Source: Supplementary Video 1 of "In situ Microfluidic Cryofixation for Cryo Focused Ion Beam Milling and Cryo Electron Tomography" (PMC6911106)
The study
The authors build a thin-walled PDMS microchannel on a thin film heater that sits on a liquid nitrogen cooled heat sink (−196 °C). The heater keeps the channel at 25 °C during live imaging; switching it off cools the channel contents under the microscope. They test the device with C. elegans L1 larvae, with electron microscopy as the later step.

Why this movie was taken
It shows live larvae in the channel while the cooling is triggered in the field of view. The worms are in M9 buffer with 10% (m/v) glycerol as cryoprotectant. The strain (HBR4) carries a GCaMP3.35 calcium indicator under the myo-3 promoter, but the greyscale frames appear to be bright field, so brightness should not be read as calcium. Single view, 10x air objective. The paper states 100 frames per second; 210 frames would be about 2.1 s if all were kept. No clock or scale bar; L1 body diameter is about 12 µm. The moment of heater switch-off is not given.

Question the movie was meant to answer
What happens to the worms' movement, shape and position, and to the look of the channel, when the heater is switched off?

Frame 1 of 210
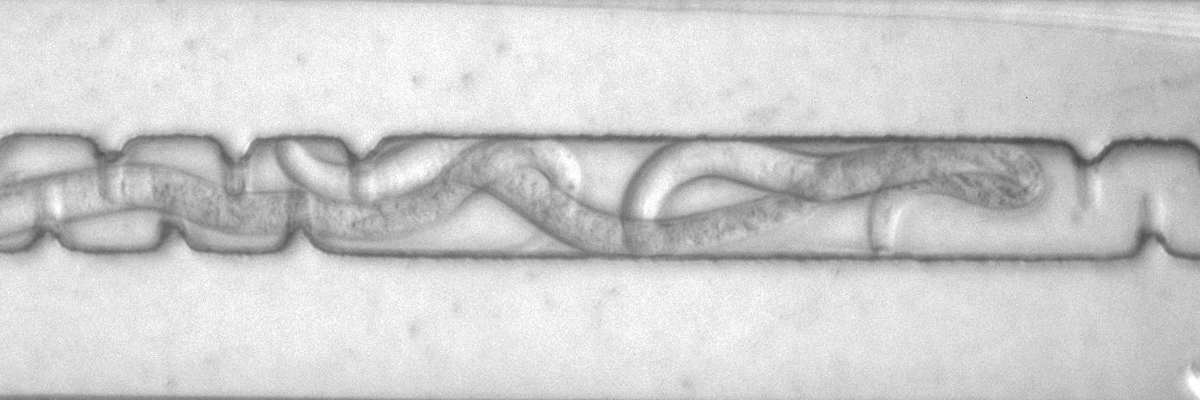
The system is a group of first-stage (L1) C. elegans larvae, alive in glycerol-containing buffer and held near 25 °C only because a heater opposes the cold sink beneath them. Each larva is a pressurised tube: an elastic cuticle surrounds body-wall muscle, gut and body fluid. Alternating dorsal and ventral muscle contraction makes bends that travel along the body. At hatching only the DD, DA and DB classes of cord motor neuron are present (PMC12393719), and L1s lean on extrasynaptic signalling to make adult-like bends; young L1s can swim but cannot sustain the rhythm (PMC10939432). Swimming worms usually bend about once or twice per second, so roughly two seconds could hold only a few strokes, perhaps broken by pauses.

Switching the heater off will pit this activity against heat loss. Cold should slow channel gating, synaptic release and myosin cycling, but solidifying water could lock the body first. Glycerol hinders ice growth in the buffer; how much has entered the larvae is unknown.

For now the contents look liquid and unfrozen: the medium is clear, the channel walls are crisp, and granular gut can be told from paler body ends. Several larvae overlap. In one, the outlines of a broad, pale arch run unbroken into a gut-bearing midbody that folds into a tight hairpin near a constriction, so arch and hairpin are probably one animal. Such bends suit flexible, active larvae, although confinement contributes and a single frame cannot show movement.

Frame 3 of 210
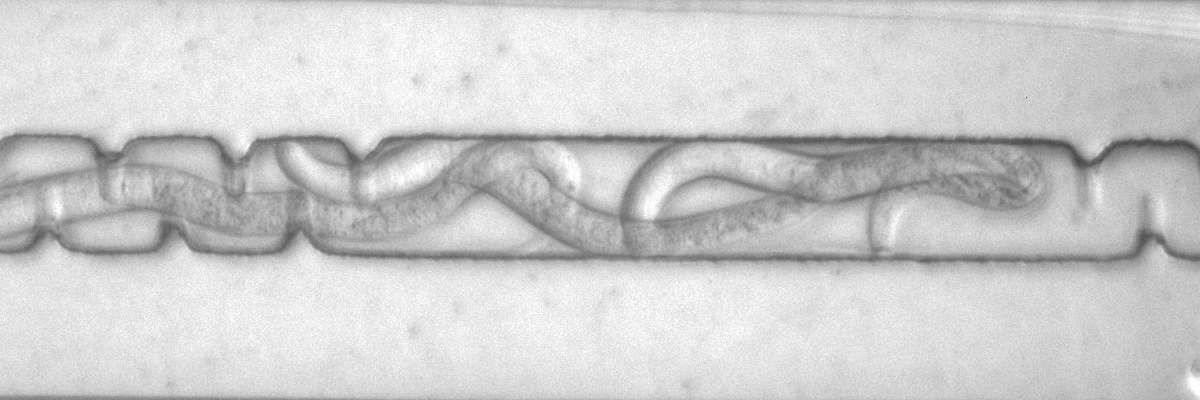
The larvae hold their posture over these two frame steps: the curves, the hairpin and the points where bodies cross stay in place, with no displacement beyond slight jitter shared with the channel walls. At the stated 100 frames per second this is only about 20 ms, or 2–4% of a stroke at one to two bends per second. Body-wall muscle could be contracting normally and barely shift the body in that time, particularly in larvae pressed against the walls and each other, so this stillness is not evidence of chilling or paralysis.

The buffer remains clear and the gut granules keep their texture, so there is no visible sign of ice in the medium or inside the animals. Cooling could already have begun without leaving a mark, since a liquid that is merely colder would look much the same.

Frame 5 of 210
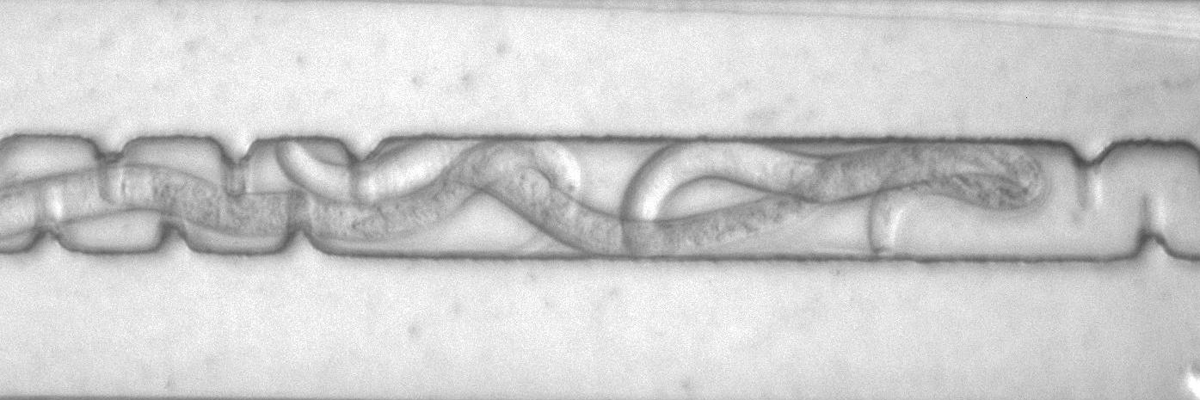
The larvae show no resolvable bending, sliding or change in body width over this interval. Their curves and hairpin persist, and even the gut granules beside the constriction keep their places relative to the cuticle and channel wall.

About 40 ms have now passed since the start, at the stated rate. A freely swimming larva caught mid-stroke might already have shifted by a visible fraction of its body width, so vigorous, unhindered swimming is becoming slightly less likely. Slow or paused movement, or muscle working against walls and neighbouring bodies, would still fit, and the frames cannot separate these from early chilling.

The buffer stays clear and the internal texture unchanged, so nothing visible indicates that water has solidified and locked the animals in place.

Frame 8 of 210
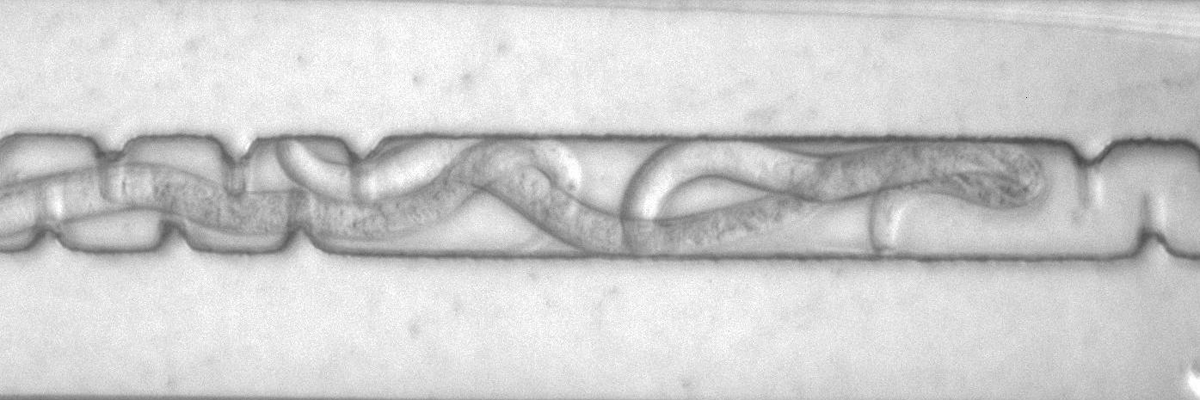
The larvae still do not bend, slide or change girth in any way I can resolve. Near the constriction, the overlapping bodies keep their crossing points and the gut granules keep their places, with only jitter shared with the channel wall.

About 70 ms have now passed since the start at the stated rate, or roughly 7–14% of a stroke at one to two bends per second. Free swimming should usually carry some part of a body visibly in that time, so unhindered strokes look unlikely for these animals. The likelier states are a pause, slow movement, or muscle tension balanced by walls and neighbouring bodies; chilled muscle remains possible.

Ice is not needed to explain the stillness: the buffer stays clear, and neither the granular interiors nor the outlines darken or roughen, as scattering crystals would probably make them do. Without an earlier record of vigorous movement, this immobility cannot date the heater switch-off.

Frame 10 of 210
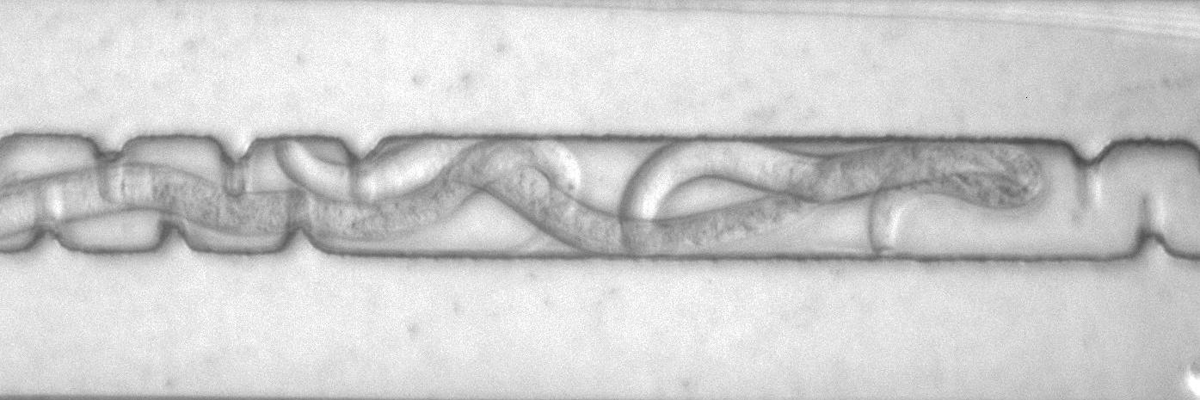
The larvae hold their posture for another two frame steps, about 90 ms from the start at the stated rate, with no bend, slide or change in girth beyond the jitter they share with the walls. A telling part is the pale, rounded body segment that curls into open buffer between the granular larva and the arch. Its free outer side appears to have room to move, yet keeps its distance from the arch. It may be a blunt end, in which case small foraging swings, which in C. elegans can run at several per second, might have begun to show. It may instead be a turn whose continuation is hidden across the granular larva, since an inner edge curves round with it; then it could be held by that contact. Wall confinement therefore does not fully explain the stillness, and a pause or slow muscle activity remains likely.

The buffer and granular interiors stay unchanged, so neither ice nor the onset of cooling can be read from this stillness.

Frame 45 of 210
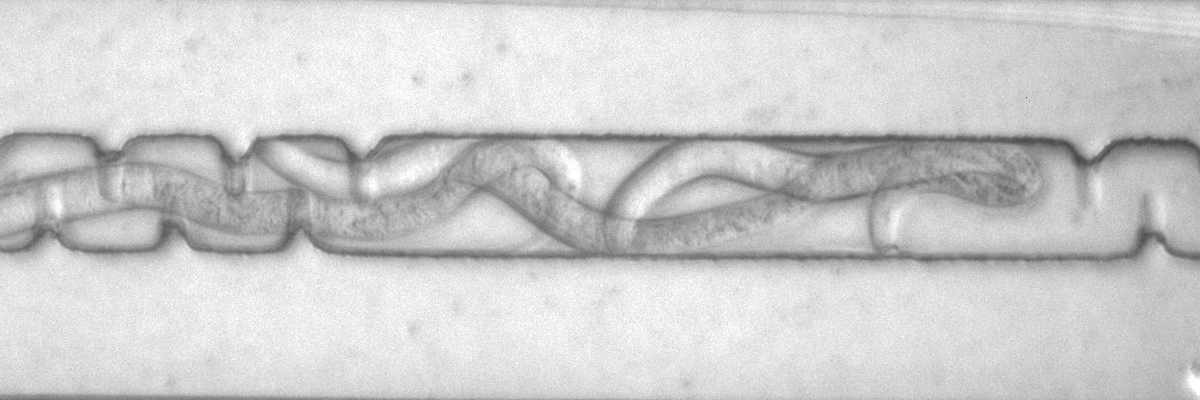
At least two larvae are moving, so the medium around them is still liquid and their body-wall muscle is probably still driving slow bends. In one, the broad pale arch, which continues into the hairpin-folded midbody and is probably that animal's pharynx-containing front, leans over. Where it crosses the granular larva it shifts by about half a body width, away from the hairpin. That granular larva's gut slides the same way by about a quarter of a body width beneath the crossing, while its midbody farther along stays put, so contact between the two may couple them. A third, pale body segment passing behind a constriction slides about half a body width along the wall.

The arch's shift builds in one direction over about 350 ms (stated rate), while the channel walls, the rounded segment beside it and the far hairpin barely move. Bulk flow would tend to carry the animals together, so local bending or sliding fits better, though elastic release or a push from a neighbour could contribute. The earlier stillness now looks more like slow movement over too short a window than a true pause.

The buffer and gut granules show no ice-like change. Slow strokes could reflect crowding, glycerol or early cooling; these frames cannot say which.

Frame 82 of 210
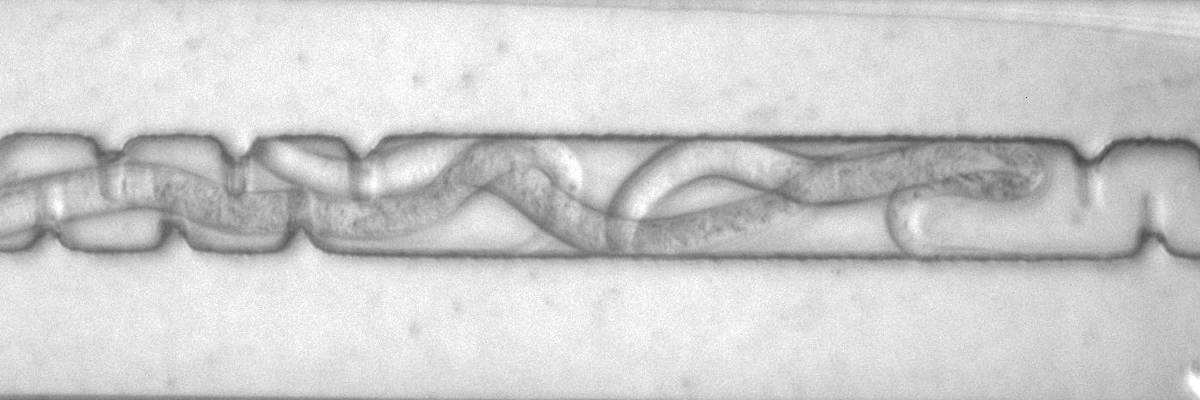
The hairpin larva now flips its thin hind end round in the fastest movement so far. The end of its pale limb had been doubled into a small hook against the far wall, with a thin line, probably the tapering tip, lying behind it. Between about frames 57 and 64 the hook slides outward by roughly two and a half body widths (about 30 µm in 70 ms at the stated rate) and opens, leaving the end stretched along that wall toward the neighbouring constriction. The limb above it rounds from nearly straight into a C-shaped bend over the same period, mostly within about 100 ms. The end looks thin along the wall, while the broad pale arch lies at the other end of the same animal, so this is probably the tail.

Such a sudden release after stillness suggests that friction or contact had held the folded tail until muscle tension and the bent, pressurised cuticle overcame it. Muscle on the inner side of the new bend probably shortened, but elastic recoil could supply much of the speed. The C-bend then creeps only slightly over the last 90 ms, no longer than the early stillness, so this does not show freezing.

The fluid must still be liquid for the tail to sweep this far, and strong chilling beforehand seems unlikely. The arch and other larvae shift little, and buffer and gut texture remain ice-free in appearance.

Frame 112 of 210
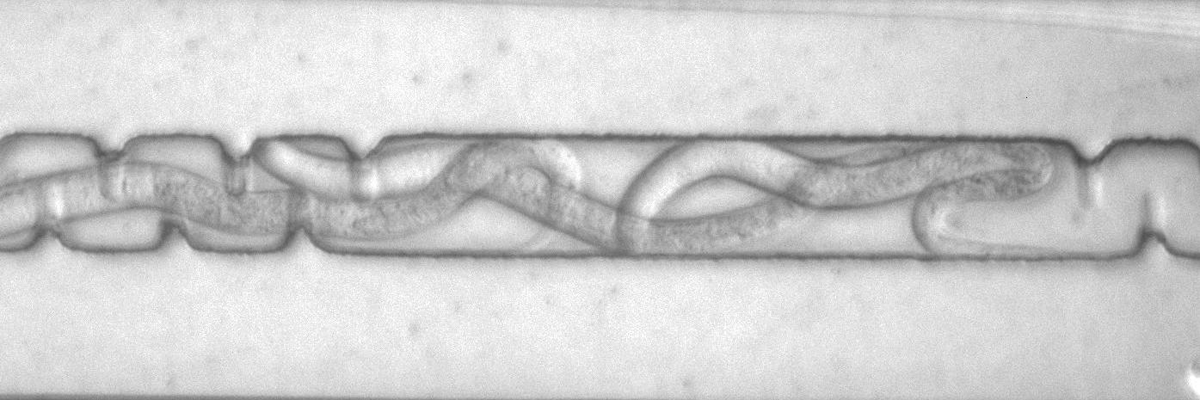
The hairpin larva is carrying the rear of its body toward the neighbouring constriction, so the fluid around it has not solidified and its neuromuscular system is probably still working. Its C-bend shifts by a little over half a body width, the hairpin's turn advances by about half, and the end lying along the wall slides further out and visibly tapers, which supports reading it as the tail. The midbody bows away from the wall, mostly before the final 90 ms, and the pale arch at the front of the same animal is drawn the same way by about a quarter of a body width.

In the folded limb the granules follow the bend but move only about half as far, so body is feeding from the gut side into the curve while the tail is paid out on the other side. The bend therefore travels headward, as in backward locomotion, probably through successive muscle contraction; elastic unfolding and sliding against the wall could contribute.

The earlier hold was a temporary pause. Nearly half of the C-bend's shift falls in the final 90 ms (stated rate), so this animal is not progressively slowing, although mild cooling remains possible. The curve has not reversed for several hundred milliseconds, so any stroke it belongs to is slow and confined.

The wedged larvae hold still, and buffer and gut granules show no ice-like change.

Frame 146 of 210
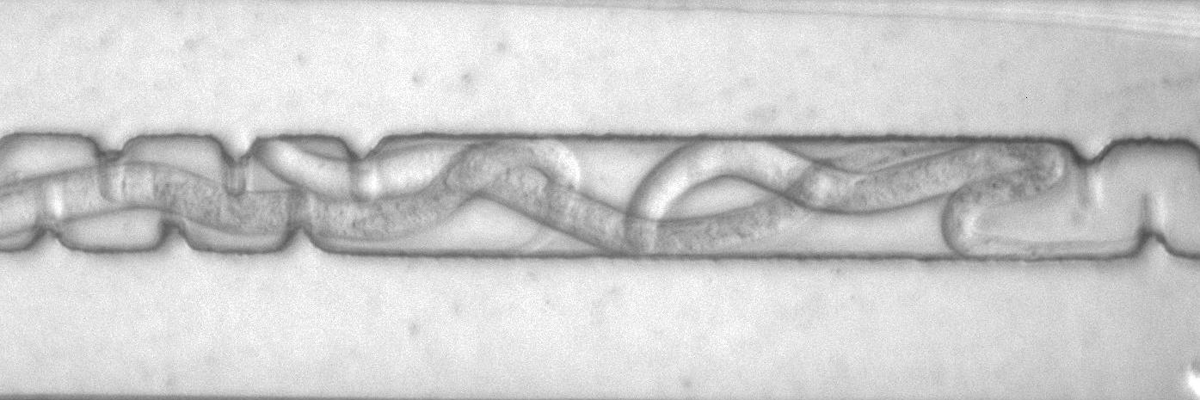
The hairpin larva is still rolling its C-bend headward along the body, so the fluid around it remains liquid and its body-wall muscle is probably still contracting. The bend shifts by about 0.7 of a body width toward the neighbouring constriction over about 340 ms (stated rate), and the gut-bearing segment now reaches into the curve. The granules move only about half as far as the bend, so fresh tissue is entering it, which favours a travelling contraction over the whole curve sliding as one piece. On its other side the tapering tail has slid along the wall as far as the constriction. The hairpin's turn also advances.

This looks like a larva backing up, tail first, in a channel that lets it move only by unrolling its folds. Contraction and elastic straightening of the fold could both drive it.

Most of the shift precedes the final 90 ms, when the bend creeps at roughly half its earlier average speed. Cooling, wall contact or the stroke's own rhythm could cause that slowing, and an earlier pause reversed.

The arch at the front of the same animal follows by about a quarter of a body width, as a connected body should, while larvae wedged at the far constrictions stay put. Buffer and gut granules still show no ice-like change.

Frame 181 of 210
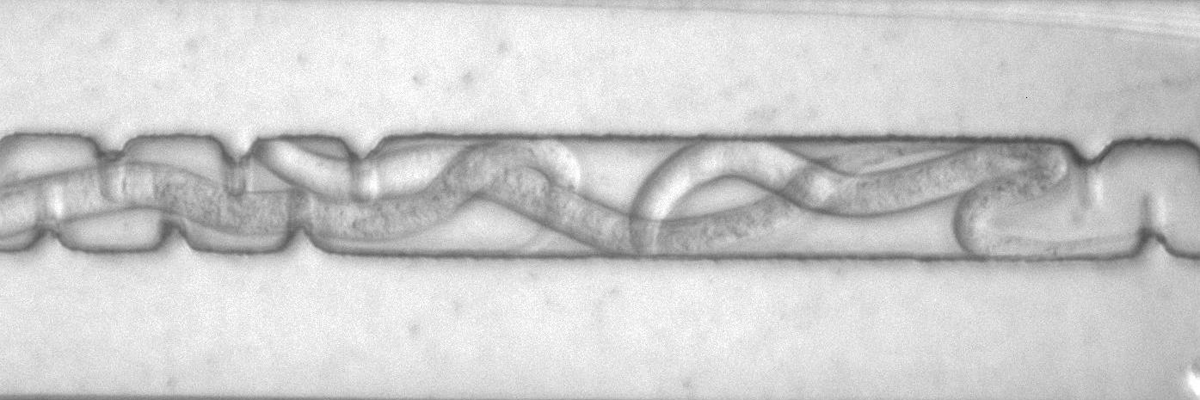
The hairpin larva has slowed but has not stopped, so its surroundings are still liquid and its muscle is probably still active. Its C-bend advances only about a third of a body width toward the neighbouring constriction in 350 ms (stated rate), compared with about 0.7 over the previous, similar interval. The pace is uneven. About half of the shift takes the first 260 ms, then a short push covers most of the rest before the bend eases again. The midbody and the arch at the front of this animal move less than a tenth of a body width each, so the remaining movement is mainly local bending or sliding near the folded tail.

The granular larva crossing beneath the arch slides slightly the other way, by about a sixth of a body width. Opposite movement of two larvae in the same stretch of channel explains poorly as bulk flow and suggests that both remain active, or that one is elastically settling against the other.

Chilled muscle could produce weaker strokes, but a larva whose tail has met a constriction and whose bend meets the wall could stall and push in the same way. The renewed push argues against a steady, cold-driven decline. The wedged larvae barely move, and neither the buffer nor the gut granules show ice-like roughening.

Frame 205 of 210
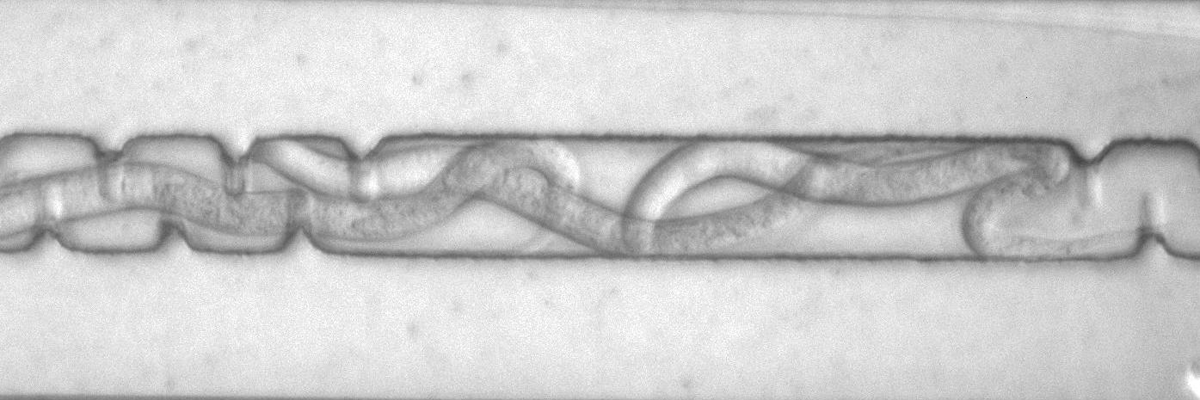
The hairpin larva is unbending its midbody, so its surroundings are still liquid for most of this interval and its body-wall muscle is probably still active. The gut-bearing segment, which had bowed away from the wall, flattens back toward it by about a quarter of a body width. About 70% of this occurs in the first 150 ms (stated rate), followed by a much slower creep. The C-bend advances by about a fifth of a body width, then nearly stalls, while the pale arch at the front of the same animal shifts back by a similar distance.

Head and tail regions moving apart as the middle straightens is what one flexible body would do when a curve between them opens. The straightening could reflect relaxation of one muscle side and contraction of the opposite side as a wave passes, or elastic recoil of the cuticle and pressurised body. Bulk flow explains the opposed shifts poorly.

The midbody is still creeping in the final frames, so the animal is not locked. In the last frame, 205, the gut-bearing tissue dims by up to about 2% and the channel edge and silicone on one side dim slightly too, a small change that the frames before it do not show. It could be the first optical sign of cooling. The buffer itself still shows no ice-like roughening.

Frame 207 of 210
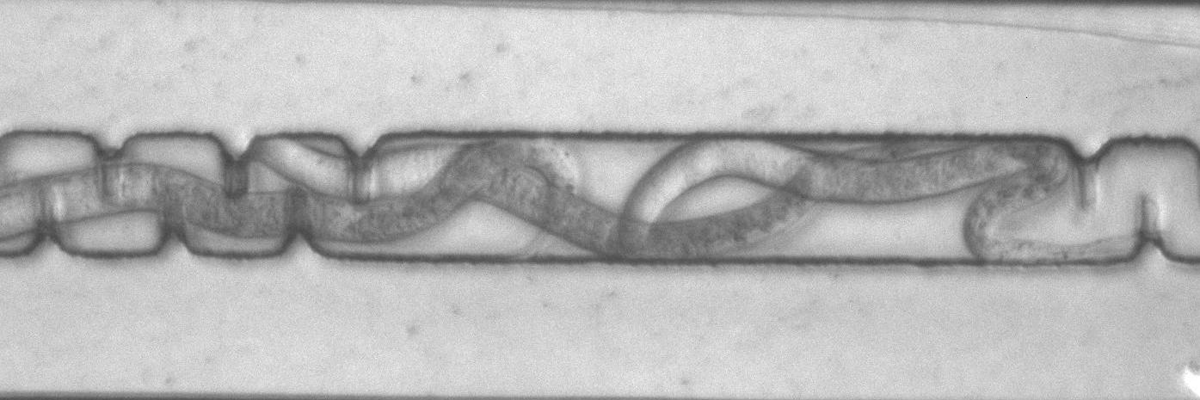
The larvae and surrounding buffer probably freeze here. After the faint dimming in frame 205, gut-bearing bodies darken abruptly by frame 206, one frame later (10 ms at the stated rate), and a little more by frame 207. Relative to the silicone beside the channel they lose about 13–20% of their brightness, against about 3–8% for the pale body parts, while the buffer loses almost nothing. Their granular interiors also coarsen modestly, most obviously in the hairpin's folded limb, and postures hold.

Sudden darkening with loss of movement is how freezing has been recognised in other nematodes, where light scattering by ice may cause it (PMC4000207). Small ice crystals inside tissue are therefore likely. A changed refractive mismatch between gut granules and cold or glassy water could add to it, and would also spare the pale parts. The clear buffer may hold glassy or very fine ice; bright field cannot distinguish these.

The silicone also dims unevenly by up to about 14%, so part of the change is optical. The channel edges thicken and move apart by about 5% of the channel width, which fits shrinkage of the cold silicone, expansion on freezing or both. A focus shift alone explains the tissue-specific darkening less well.

The larvae were still bending shortly before, so cold had not fully paralysed them; solidification probably caught them in mid-posture. Two frames of stillness alone would not prove locking.

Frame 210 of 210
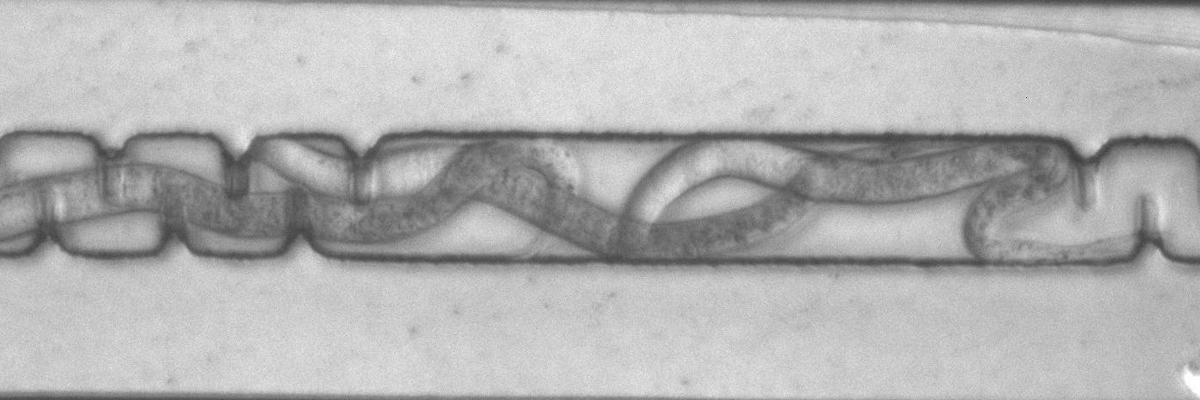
The larvae remain in the posture in which they were caught, and the frozen appearance settles over another 30 ms (stated rate). The gut-bearing bodies stay dark and coarsely mottled, and relative to the silicone they darken by only about another 1%. The whole field, silicone included, still dims by about 2%, at a falling rate, which suggests that the device and its contents go on cooling after the tissue has solidified. The channel walls stay thick and hold their new spacing.

The tissue transition was thus largely made between two successive frames and essentially finished about 20 ms after the first faint sign. A related heater device cooled at about 20,000 K per second (PMC11434347), which would remove more than 100 K in under 10 ms, so freezing at this speed is physically reasonable. Any later crystal growth is too small or slow to resolve here.

Earlier pauses lasted longer than this, so stillness alone still proves little. The sustained, sudden change in tissue is the stronger evidence for solidification, although a lasting focus or device shift is not excluded as a contributor. If the larvae did freeze, heat left faster than their bends could change, preserving body shape and position without visible shrinkage or rupture. Whether cell ultrastructure survived, and whether the clear buffer is glassy or finely crystalline, needs electron microscopy or diffraction.

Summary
Each larva is a pressurised elastic tube bent by opposing dorsal and ventral body-wall muscles, and it can move only while the heater keeps its surroundings liquid. Times assume 100 frames per second with none dropped; the frames show no obvious cut or repeat. The larvae showed no resolvable movement over the first 90 ms, then slow, unequal bending by frame 45 (0.44 s). The most active animal is one larva seen along most of its length: a broad pale arch at the front, a gut-bearing midbody, a hairpin and a tapering tail. Around frames 57–64 it flipped its hooked tail along the wall, about 30 µm in 70 ms, and formed a C-shaped bend. The bend then rolled headward, with gut-bearing tissue entering it by frame 146, as in a larva backing up. This slowed by frame 181 (1.8 s), but the midbody was still straightening towards frame 205 (2.04 s). A faint dimming appeared in frame 205; gut-bearing tissue then darkened abruptly by frame 206 and settled within about 20 ms, while channel edges thickened. Posture held to frame 210. Rapid solidification, probably including small ice crystals in tissue, best explains this.

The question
The movie answers this partly. Larvae bend slowly until close to the transition, then hold posture and position without visible shrinkage, swelling or rupture (frames 205–210). Relative to the adjacent silicone, gut-bearing bodies darken by about 14–21%, pale parts by about 3–8% and open buffer hardly at all. The channel widens by about 5%, perhaps through shrinkage of cold silicone, expansion on freezing or both. The uneven dimming outside the channel, up to about 16%, means part of the change is optical, but the tissue-specific darkening favours freezing, and sudden darkening marks freezing in other nematodes (PMC4000207). Heater switch-off is unmarked. A related device cooled at about 20,000 K per second (PMC11434347); if this one is similar, cooling probably began close to frame 205, and the earlier pauses need no chilling. About 40 ms of stillness afterwards is shorter than earlier pauses, and clear buffer does not establish glassy ice.

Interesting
First, gut-bearing segments darken more than pale parts. Their granules or water content may alter ice nucleation or scattering; I am fairly sure of the difference, unsure of the cause. Comparing gut-granule mutants, with cryo-electron diffraction by tissue, would test this.

Second, the hairpin larva appears to reverse. The end along the wall tapers to a point, the opposite end is the broad pale arch, and the bend moves from tail towards gut. Confidence in the tail is good; confidence in active backward locomotion is moderate, because elastic unfolding of a trapped tail could do part of this. Young L1s do not sustain rhythmic swimming (PMC10939432), so irregular strokes need not mean cold. Muscle calcium imaging with a pharyngeal marker would settle it.

Third, the larvae show no obvious body-wide contraction before the transition. The first optical sign precedes the main darkening by only one frame, so freezing may outrun any muscle response, or contact may mask one. I am fairly sure no large contraction occurred, but unsure why. Simultaneous muscle calcium imaging and temperature recording, with switch-off marked and slower cooling as a comparison, would separate these.

